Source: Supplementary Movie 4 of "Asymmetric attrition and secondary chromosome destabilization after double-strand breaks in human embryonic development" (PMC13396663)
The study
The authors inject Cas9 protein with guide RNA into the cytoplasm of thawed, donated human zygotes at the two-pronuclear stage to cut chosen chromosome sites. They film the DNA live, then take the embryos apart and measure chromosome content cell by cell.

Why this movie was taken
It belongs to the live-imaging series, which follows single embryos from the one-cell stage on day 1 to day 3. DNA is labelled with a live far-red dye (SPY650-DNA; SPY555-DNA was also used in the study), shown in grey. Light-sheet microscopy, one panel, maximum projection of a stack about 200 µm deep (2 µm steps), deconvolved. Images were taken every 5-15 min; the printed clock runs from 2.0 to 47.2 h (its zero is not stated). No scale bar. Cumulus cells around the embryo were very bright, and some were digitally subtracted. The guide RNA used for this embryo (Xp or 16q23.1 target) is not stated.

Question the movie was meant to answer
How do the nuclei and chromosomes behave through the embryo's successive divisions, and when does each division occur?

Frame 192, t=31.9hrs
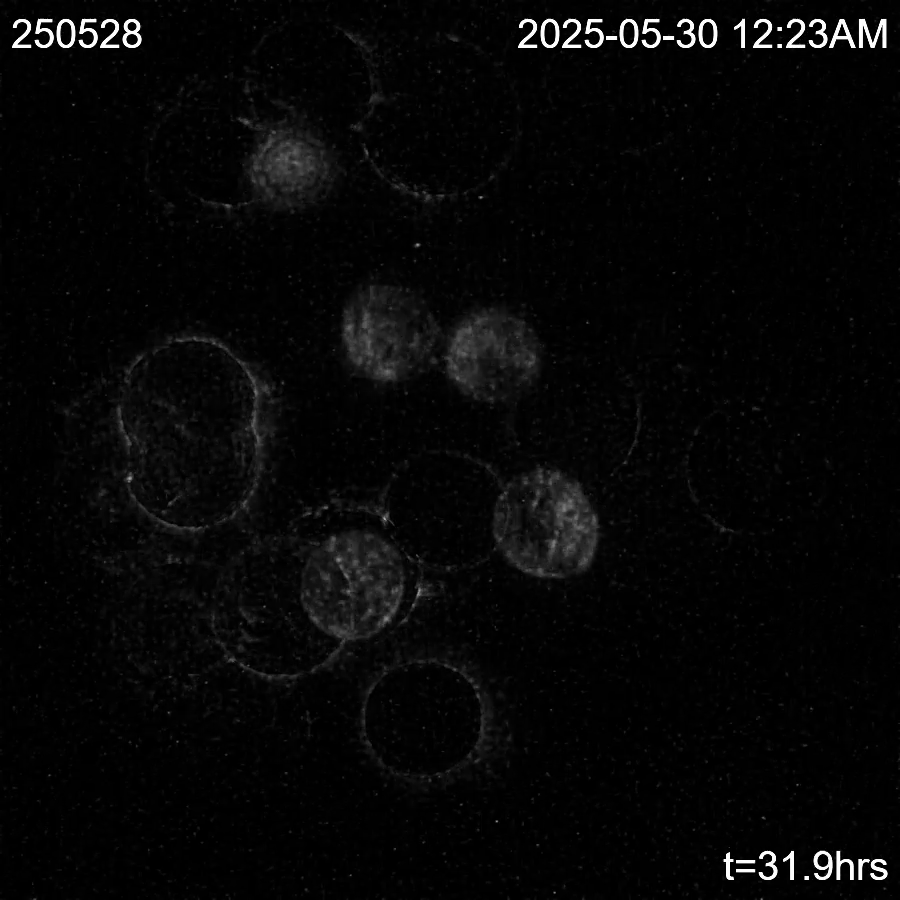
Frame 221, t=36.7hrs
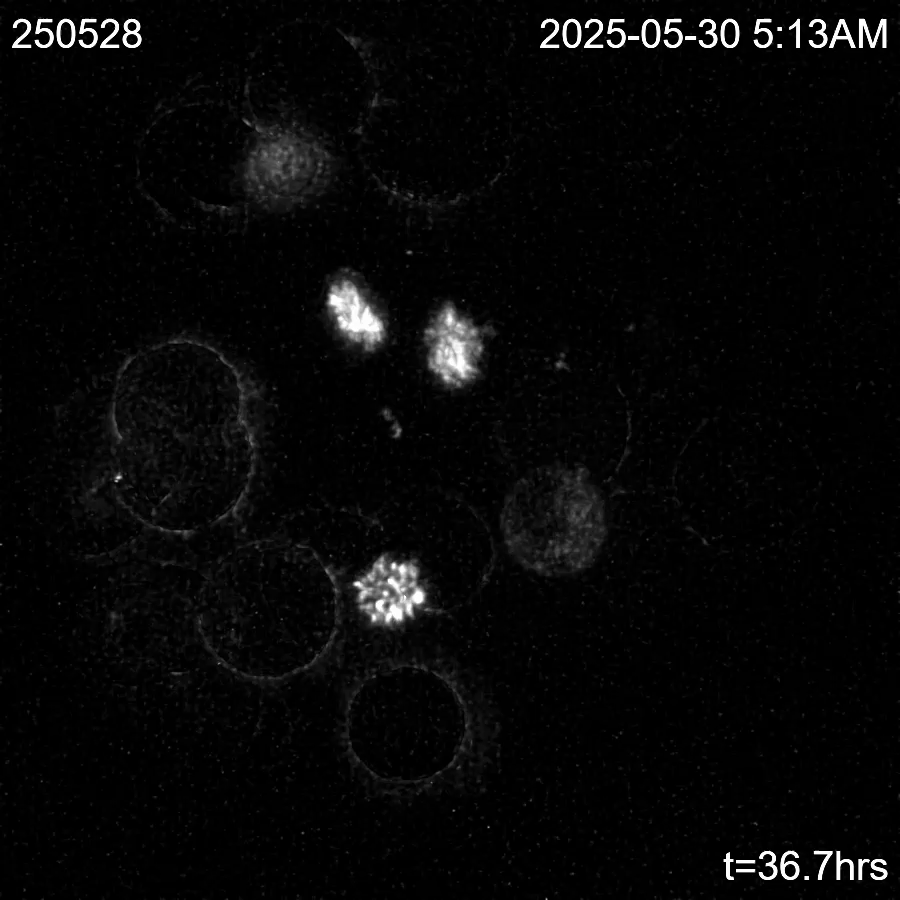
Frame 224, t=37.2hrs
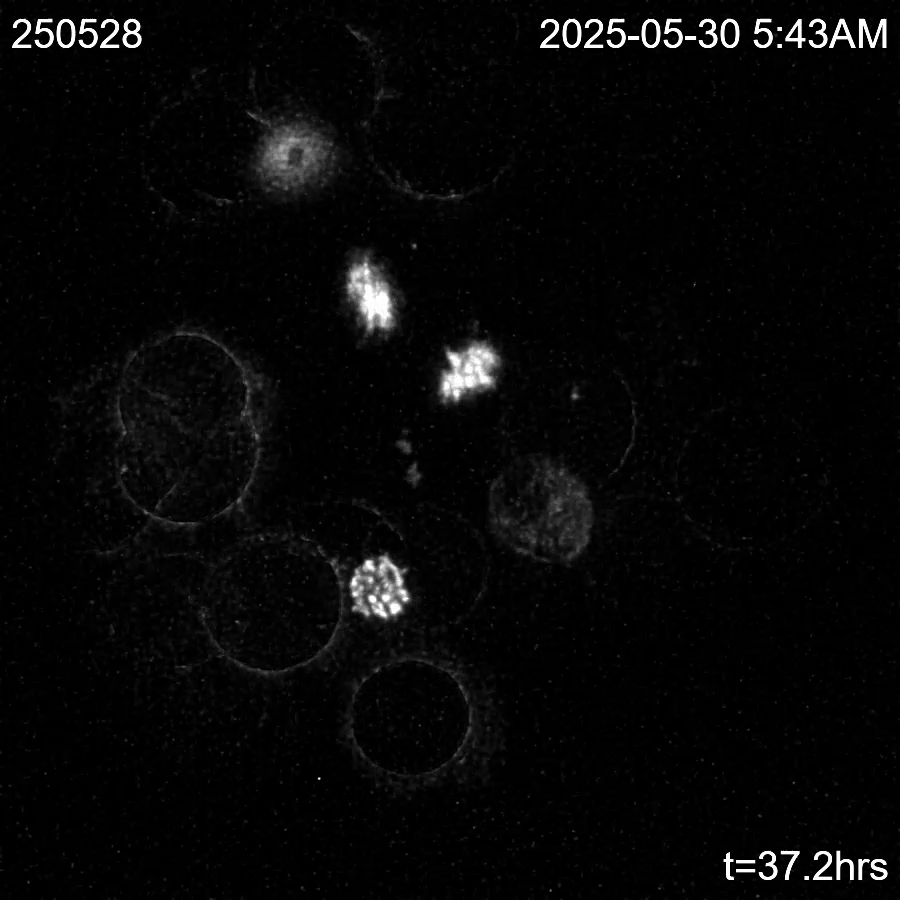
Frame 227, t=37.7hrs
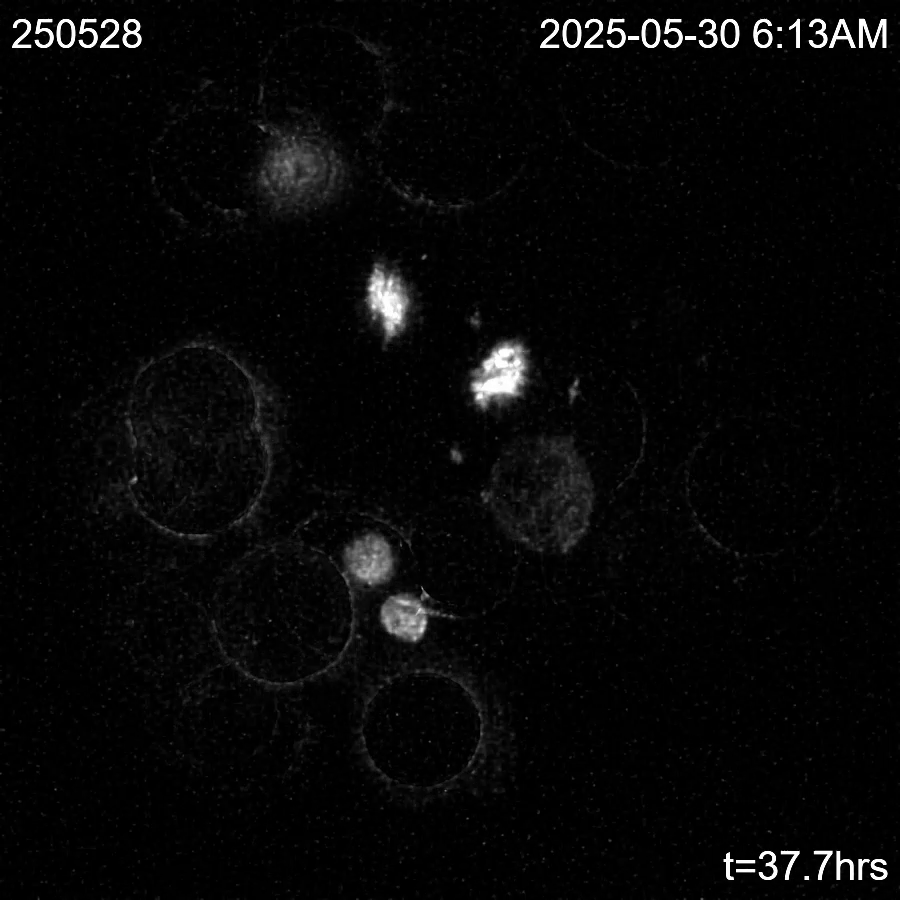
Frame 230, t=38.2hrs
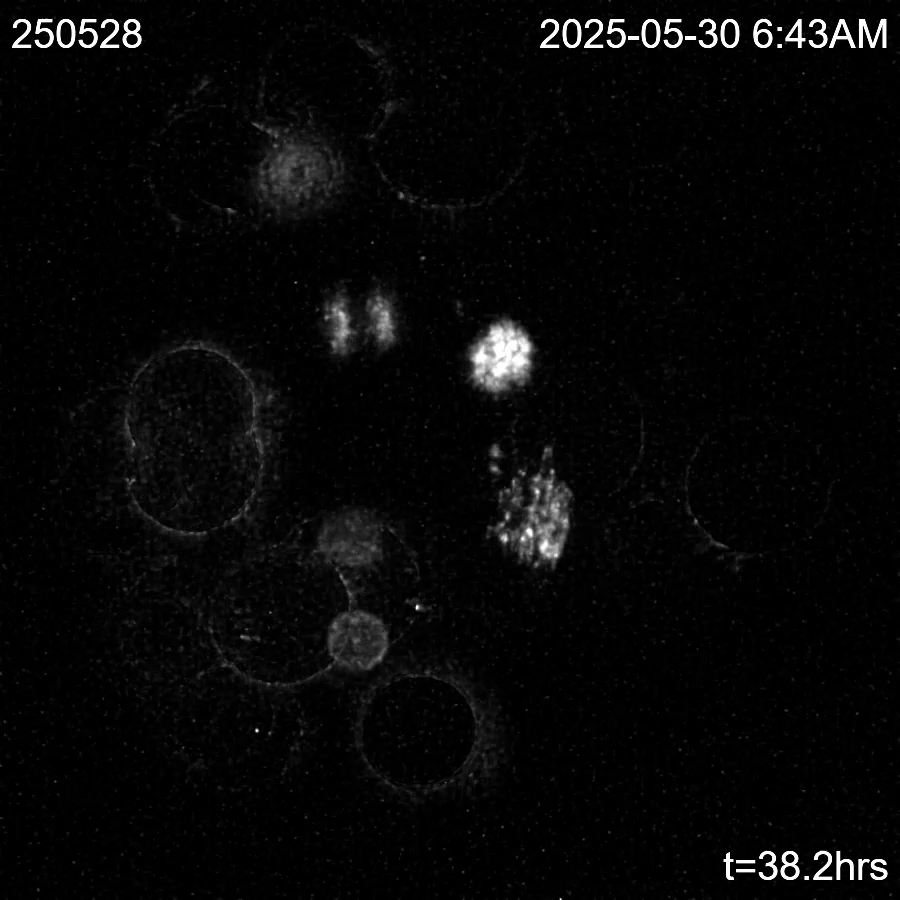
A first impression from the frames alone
A DNA body comes out at the edge of an apparently intact interphase nucleus. Seen: at 34.2 h a brighter knob lies within the nucleus's lower margin. By 35.6 h an irregular, brighter body lies just outside that margin while the main nucleus is still round and diffuse, well before its chromosomes collapse at 35.9-36.1 h. Known: micronuclei usually form at mitotic exit, not in late interphase; nuclear budding or herniation is a rarer route. Inference: the nucleus may be budding off or herniating DNA, perhaps a broken arm or an accessory lobe. A pre-existing micronucleus moving out from in front of the nucleus would look the same in a projection.

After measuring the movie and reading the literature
Knob beside nucleus is an already reported micronucleus
In one four-cell human embryo, a small DNA body that seems to leave a resting nucleus is shown and named as an inherited micronucleus in the authors' own figure, and the movie fits that better than budding but cannot prove it.

The first reader saw a bright knob at the lower edge of a four-cell nucleus at 34.2 h and a separate body by 35.6 h, and asked whether the intact nucleus was releasing DNA. The knob is real: it is visible in 11 of 11 frames from 206 to 216 and becomes two unaligned fragments after the nucleus condenses at 36.1 h. This is one body in one embryo. A ring measurement caught it in 10 of those frames; a stricter detector caught only 2, because the body merges with the nucleus.

How it got there is not shown. The deciding test, depth in the original stack or an envelope marker, cannot be run on a projection. Motion is mixed. The nucleus slid about 16 pixels just as the knob appeared, and the knob's position had been inside the nuclear disc one frame before, so it could have been hidden. Yet over frames 206-210 the knob moved 18 pixels together with the nucleus, and only then parted from it. That fits a touching or tethered micronucleus, but also budding.

History tips the balance. Beside the one parent nucleus at the two-cell stage lies a blurred body, then a compact speck at 18.0 h while the nucleus is still round, and fragments sit off the chromosome plate at the second mitosis. DNA was outside the nucleus a cycle earlier. The link is inferred: I have no continuous track from frame 136 to 205, and faint bodies in that period are near noise.

The source paper reports it. Supplementary Figure 6A arrows this knob as '3rd interphase +26.8h', which is frame 209. The text calls it a micronucleus originating at the first mitosis and links it to a chromosome 18 loss in two of eight cells. I therefore favour an inherited micronucleus at about 80% and leave budding at 14%.

Three opened movies gave no clear case of budding, but on sampled frames, one saturated and one, the control, with lobed nuclei of its own. Interphase buds are known in HeLa cells.

What may be left is timing: the body looks compact about 40 minutes before its nucleus collapses, and a similar speck precedes collapse one cycle earlier. These are two events in one lineage. Summed brightness also rose, then fell, so focus or overlap could produce the effect, and early condensation in micronuclei is already described from cancer cells. A small body beside the sister nucleus at frames 219-226 is unexplained.

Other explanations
(a) Late-interphase budding or herniation: about 14%. For: rim contact and shared motion at 206-210, sudden separation at 211, nothing resolved before. Against: extranuclear DNA in the parent cell a cycle earlier. The test by loss of nuclear signal failed: the body is about 5% of the nuclear sum, while that sum drifts by over 20%.
(b) Debris or other DNA outside the cell: about 4%. Against: it brightens to 161-167 when the nucleus collapses. For: its summed signal is not conserved.
(c) Noise, deconvolution or splice: about 2%. Against: 11 of 11 distinct frames by eye.

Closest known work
PMC13396663 (source, opened): same body, same frame, called a micronucleus; nothing is left as new about its presence.
PMC2851613 (passages opened), nearest outside paper: HeLa time-lapse under hydroxyurea, micronuclei mostly after mitosis, nuclear buds also in interphase. Same alternatives, different cells and cause.
PMC10875028 (passages opened): review; embryo micronuclei can persist through divisions; premature condensation in micronuclei from cancer-cell work; budding in expanding blastocysts.
PMC3206950 (abstract only): micronuclei by interphase budding in cultured cells.
PMC4725495: could not be opened.
Left as possibly new: only the relative timing of condensation, untested.

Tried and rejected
Off-nucleus detector: found the body at 211, 212, 217 and 219 but missed it at 206-210 and 213-216, so its silence at 193-205 is not evidence of absence. Two-disc fit: poor before about frame 159, missed the knob at 206. Conservation of nuclear or body signal: not sensitive, and the body sum was not constant. A simple 'stationary body, moving nucleus' reading: rejected, since the body moved with the nucleus at 206-210. Movie 3 as a duplicate: rejected, frames differ.

